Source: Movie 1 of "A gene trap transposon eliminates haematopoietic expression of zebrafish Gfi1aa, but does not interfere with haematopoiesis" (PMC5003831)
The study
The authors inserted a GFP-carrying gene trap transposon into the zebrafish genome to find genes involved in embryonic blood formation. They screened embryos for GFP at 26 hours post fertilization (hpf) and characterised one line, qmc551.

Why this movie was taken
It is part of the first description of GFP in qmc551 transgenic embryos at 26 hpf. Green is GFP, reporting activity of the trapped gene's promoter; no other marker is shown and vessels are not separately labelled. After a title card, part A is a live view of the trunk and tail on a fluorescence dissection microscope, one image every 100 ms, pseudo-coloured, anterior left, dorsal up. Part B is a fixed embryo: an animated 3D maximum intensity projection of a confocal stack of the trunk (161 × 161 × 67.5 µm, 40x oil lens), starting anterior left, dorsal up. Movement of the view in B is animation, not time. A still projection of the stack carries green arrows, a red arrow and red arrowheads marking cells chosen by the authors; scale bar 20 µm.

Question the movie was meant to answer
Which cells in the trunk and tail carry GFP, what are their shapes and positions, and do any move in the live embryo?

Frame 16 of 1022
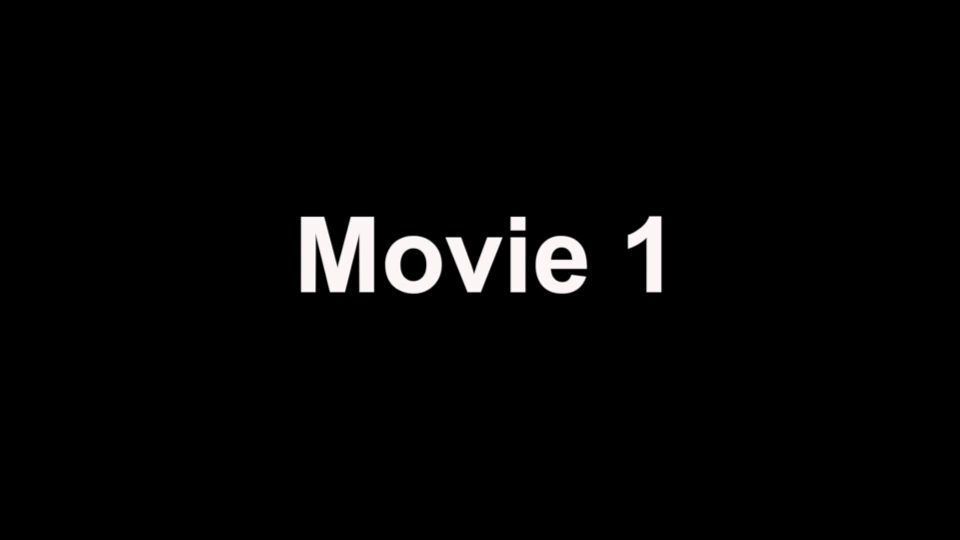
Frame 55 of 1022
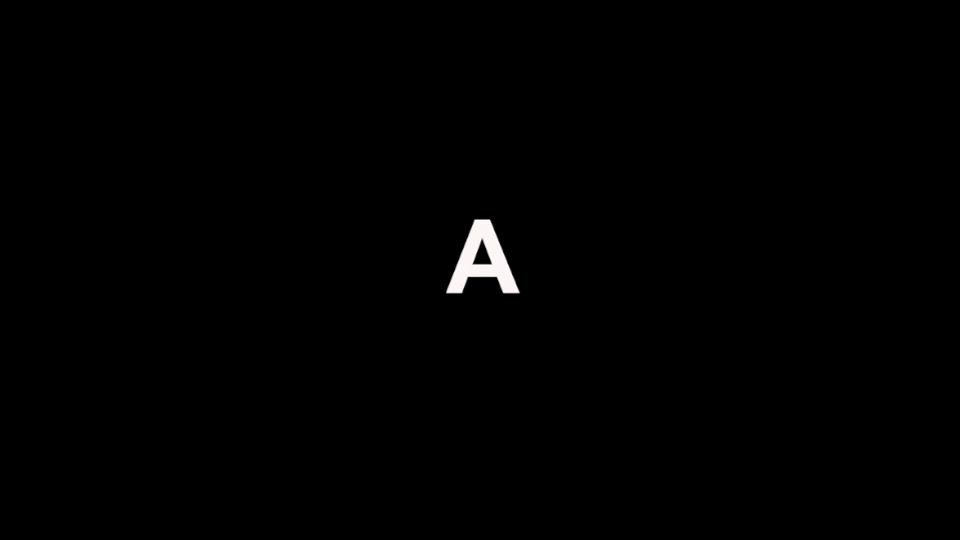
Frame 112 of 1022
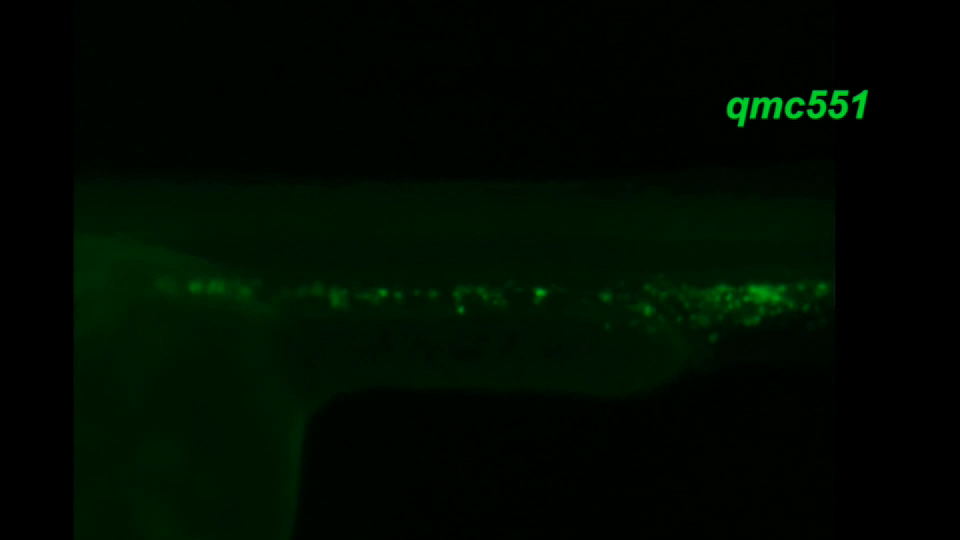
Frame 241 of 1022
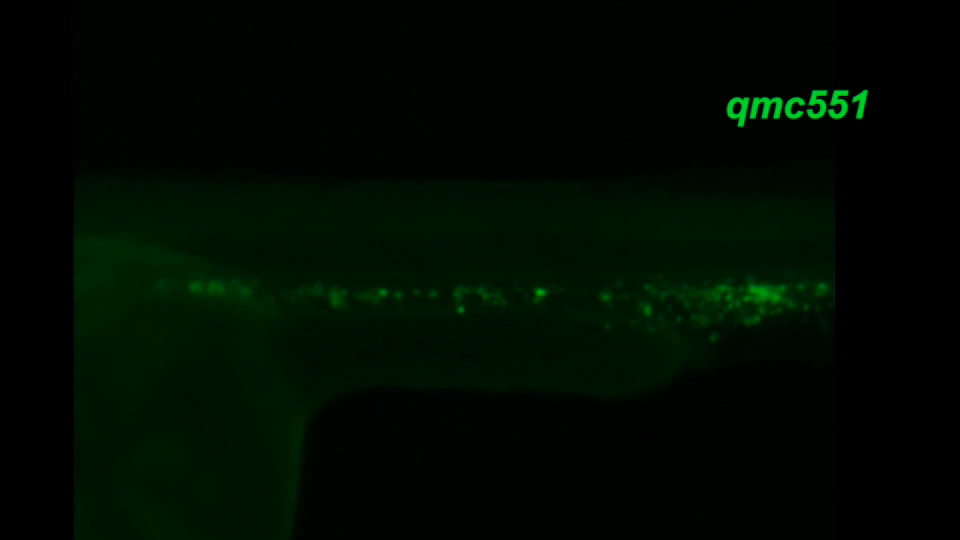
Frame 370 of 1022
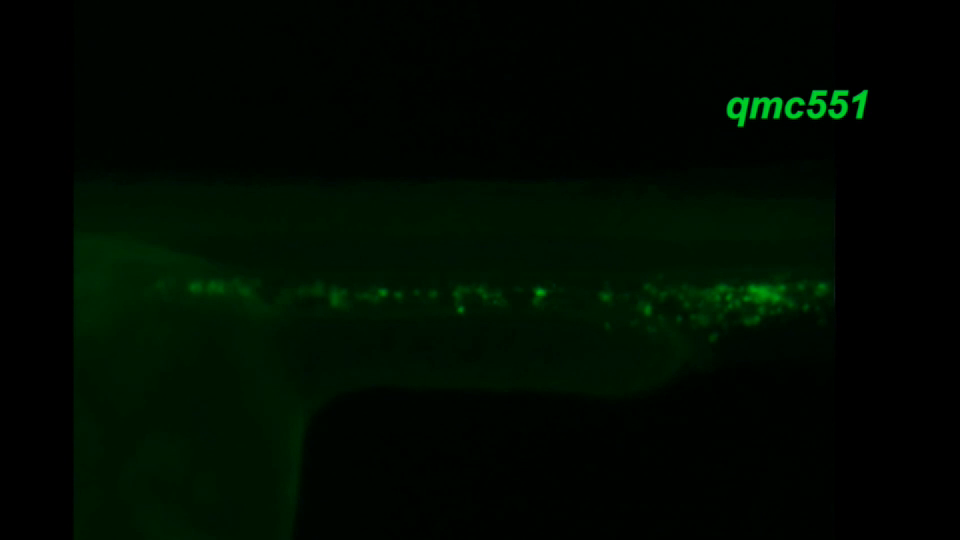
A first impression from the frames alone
Brightest GFP cells are a sparse resident row at the likely aortic floor, while circulating cells carry less GFP. The bright trunk cells hold the same positions and relative brightness from frame 112 to 438, while fainter cells pass above them tailward and below them headward (followed in the earlier notes). No continuous tubes and no intersegmental sprouts light up, so the promoter is not used at this level by all endothelium. Position, discontinuity and immobility fit early haemogenic endothelium in the aortic floor at 26 hpf, before the usual budding period. That identity is an inference: lodged blood cells, upper vein wall cells or slow myeloid cells could also hold still for about 12 s.

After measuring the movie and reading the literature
Bright still cells between zebrafish trunk vessels
In one live 26-hour zebrafish embryo, sixteen bright green spots in the trunk stay still while dimmer cells stream past above and below, but no second marker was imaged there, and the paper's marker images of other embryos show that such cells can be either aorta-floor cells or trapped red-blood-cell precursors.

The test that would settle this finding is absent: none of the 16 live spots was imaged with a second marker, so what they are cannot be read from this clip.

What can be read is clear. Two streams of blood cells pass through the trunk, the upper tailward and the lower headward. Between them lies a broken row of bright GFP spots. All 16 maxima kept still (at most 0.09 px) with steady brightness while flow continued on both sides. Thirteen of 16 lie between the streams and three at or below the venous one. Fifteen of 16 had a higher peak than the brightest moving cell found in the sampled windows. By flux the faintest resident overlaps the upper range of moving cells. Smearing residents by the measured displacements removes under 40% of their peaks, so blur alone does not make the gap. Focus, depth, stacked cells and unequal background subtraction were not controlled, so this is not a GFP-per-cell ratio.

The first reader took these cells to be early haemogenic endothelium. The paper supports that in part. Its legend for this clip lists stationary blood cells as well as elongated cells between the vessels. In other 26 hpf embryos the spindle cells are endothelial and arterial, whereas bright extravascular cells carry gata1:dsRed and are called trapped red cell precursors. In the fixed embryo of this same movie all four arrowhead regions are brighter than all 22 regions on in-vessel and spindle cells, and spindle cells are dimmest. So brightness is a poor sign of haemogenic identity.

The counter-evidence also counts. Three of those four bright regions lie ventral to the vessel rather than in the row. At 27-28 hpf many bright row cells look gata1-negative (by eye). From 31 hpf, of 14 row maxima in one frame, eight were rich in the endothelial marker, five green-dominant and one intermediate. I therefore infer a mixed row (about 70%), with even odds on whether the very brightest spots are mainly trapped precursors.

The nearest paper is the source itself, which already reports still cells, both identities and cells later leaving the aortic floor. A runx1 reporter study places gfi1aa in the runx1-high floor cells at 29 hpf. All that remains is a brightness comparison in one embryo, which the paper shows in images but which I did not find measured. Confocal sections of a live triple-marker embryo at 26 hpf would settle the proportions.

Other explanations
1. Mostly haemogenic endothelium (first reader), about 30%; also the commonest component if the row is mixed. For: 13 of 16 spots between the streams; Fig. 4E/I; 8 of 14 Movie 2 maxima tdTom-rich, though at 31 hpf. Against: spindle ROIs are the dimmest class in part B, 7 of 7 below 28; 3 of 16 live spots are at the venous level. Not decisive: thin cells dim in projection, and the stained panels use other gains.
2. Brightness gap made by imaging: motion blur alone under 10%, because synthetic blur falls short and part B, fixed after an anaesthetic overdose, still ranks arrowheads above in-vessel cells. Exposure time is not given. Contribution from focus, depth, stacked cells, compression and median subtraction is likely and unmeasured.
3. Slow myeloid cells, under 5%: about 12 s of stillness cannot exclude them; the paper's myeloid marker test is at 6 dpf in the head.
4. Vein-wall cells, under 5% for the row: Fig. 1K shows the arterial Notch reporter, in another embryo; the 3 of 16 low spots are not covered.
5. Frozen frames or drift: excluded, since flow continues on both sides.

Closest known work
Nearest: PMC5003831 (source, opened): same line, stage and cells, identities by markers in other embryos; left over is only a per-spot brightness comparison in one clip.
PMC6687740 (passages opened): gfi1aa confined to the runx1-high kdrl+ floor fraction at about 29 hpf; residual Citrine also in primitive erythrocytes. Different reporter, sorted cells, no live flow comparison in the passages read.
PMC8790037 (passages opened): gfi1aa mutants and primitive erythropoiesis; no such comparison in the passages read.

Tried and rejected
Drift, saturation, repeated frames and bleaching checked and rejected. Motion blur tested by synthetic smear and by flux. First event detector excluded its borders and found nothing; corrected in a check. Spot shape (aspect ratio 1.0-2.1) dropped as a discriminator because spots merge. One script returned no output and was rerun shorter. My earlier 60% for trapped precursors being the brightest spots was lowered to 50% after noting that 3 of 4 arrowhead ROIs are ventral to the vessel.

